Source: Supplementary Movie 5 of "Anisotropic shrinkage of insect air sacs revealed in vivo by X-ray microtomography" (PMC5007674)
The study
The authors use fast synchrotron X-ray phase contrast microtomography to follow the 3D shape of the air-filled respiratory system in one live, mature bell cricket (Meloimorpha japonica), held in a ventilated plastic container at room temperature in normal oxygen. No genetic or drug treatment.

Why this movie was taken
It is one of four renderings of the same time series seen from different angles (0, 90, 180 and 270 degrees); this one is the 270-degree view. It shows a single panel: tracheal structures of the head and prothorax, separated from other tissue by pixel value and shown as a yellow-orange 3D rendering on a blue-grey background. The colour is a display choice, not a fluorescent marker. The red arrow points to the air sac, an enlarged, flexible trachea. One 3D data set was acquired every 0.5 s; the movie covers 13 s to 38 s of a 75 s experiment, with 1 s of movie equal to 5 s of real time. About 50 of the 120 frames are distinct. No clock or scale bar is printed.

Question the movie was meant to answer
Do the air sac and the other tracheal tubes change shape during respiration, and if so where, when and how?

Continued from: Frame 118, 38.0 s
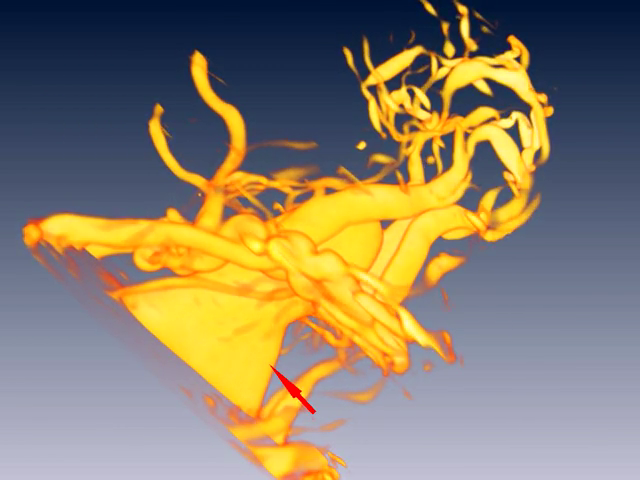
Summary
The cricket carries oxygen as gas from its spiracles through cuticle-lined tracheae into the tissues. Stiffened tubes stay open, while a flexible air sac can change volume when muscles press on it or raise haemolymph pressure. Only the lumen is visible here, so muscle, pressure and valves are inferred.

From 13 to 38 s the sac stayed broadly filled but did not rest. Its corner beside the prothoracic tubes swelled at 13.9 s, was compressed from 15.6 s, was deepest at 18-19 s and refilled by about 23 s. It was compressed again from 24.8 s, deepest near 27 s, refilled by about 32 s, and was compressed a third time from 33.5 s. Each cycle took about nine seconds. The free edge behind the corner also bulged outward briefly at about 13.9, 25.2 and 36.1 s.

The thick trunks and large head loops kept their calibre. The tube bundle and the junction in front of the lower head trunk flickered between two forms throughout.

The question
Yes, the air sac changes shape and the main tubes hardly do. The largest repeated change is at the sac's corner, where the wall moves in and out by about a third of the width of the lower head trunk: compare 23.3 s, full, with 27.7 s, drawn in. Compression takes one to three seconds, is held, and gives way to slower refilling. The lower head trunk's width varies by only 1-2%.

The rhythm fits ventilation, but without airflow or gas records I cannot assign compression to expiration. One view also hides flattening along the line of sight.

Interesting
First, the sac seems to have two rhythms: about nine seconds at the corner and about eleven between the brief bulges. In the isolated-sac rendering of the same experiment, the front part narrows sharply at about 14-15, 25 and 36 s while the part behind widens, suggesting gas is pushed backward within the sac. Confidence is moderate for two movements, low for their cause. In a beetle, abdominal pressure can exceed thoracic pressure during some abdominal movements (PMC6465363), so uneven pressure is plausible. Recording pressure at two sites and neck, thoracic and abdominal muscles during scanning would test it.

Second, the sac yields while the trunks hold, suggesting that wall stiffness decides where pressure acts; a muscle pressing locally is the alternative. Confidence is high that these trunks keep their outline, low for the cause. This is not general: in a grasshopper an abdominal trunk was compressed at 0.8-1.0 Hz (PMC2672055). Measure tube cross-sections in 3D and compare taenidia by electron microscopy.

Third, the tube bundle switches form at every sample for 25 s, whatever the sac does. Alternate scans probably differ, but a movement locked near 1 Hz would look alike at two samples per second. Scanning at a different rate, or scanning a dead cricket, would separate these.

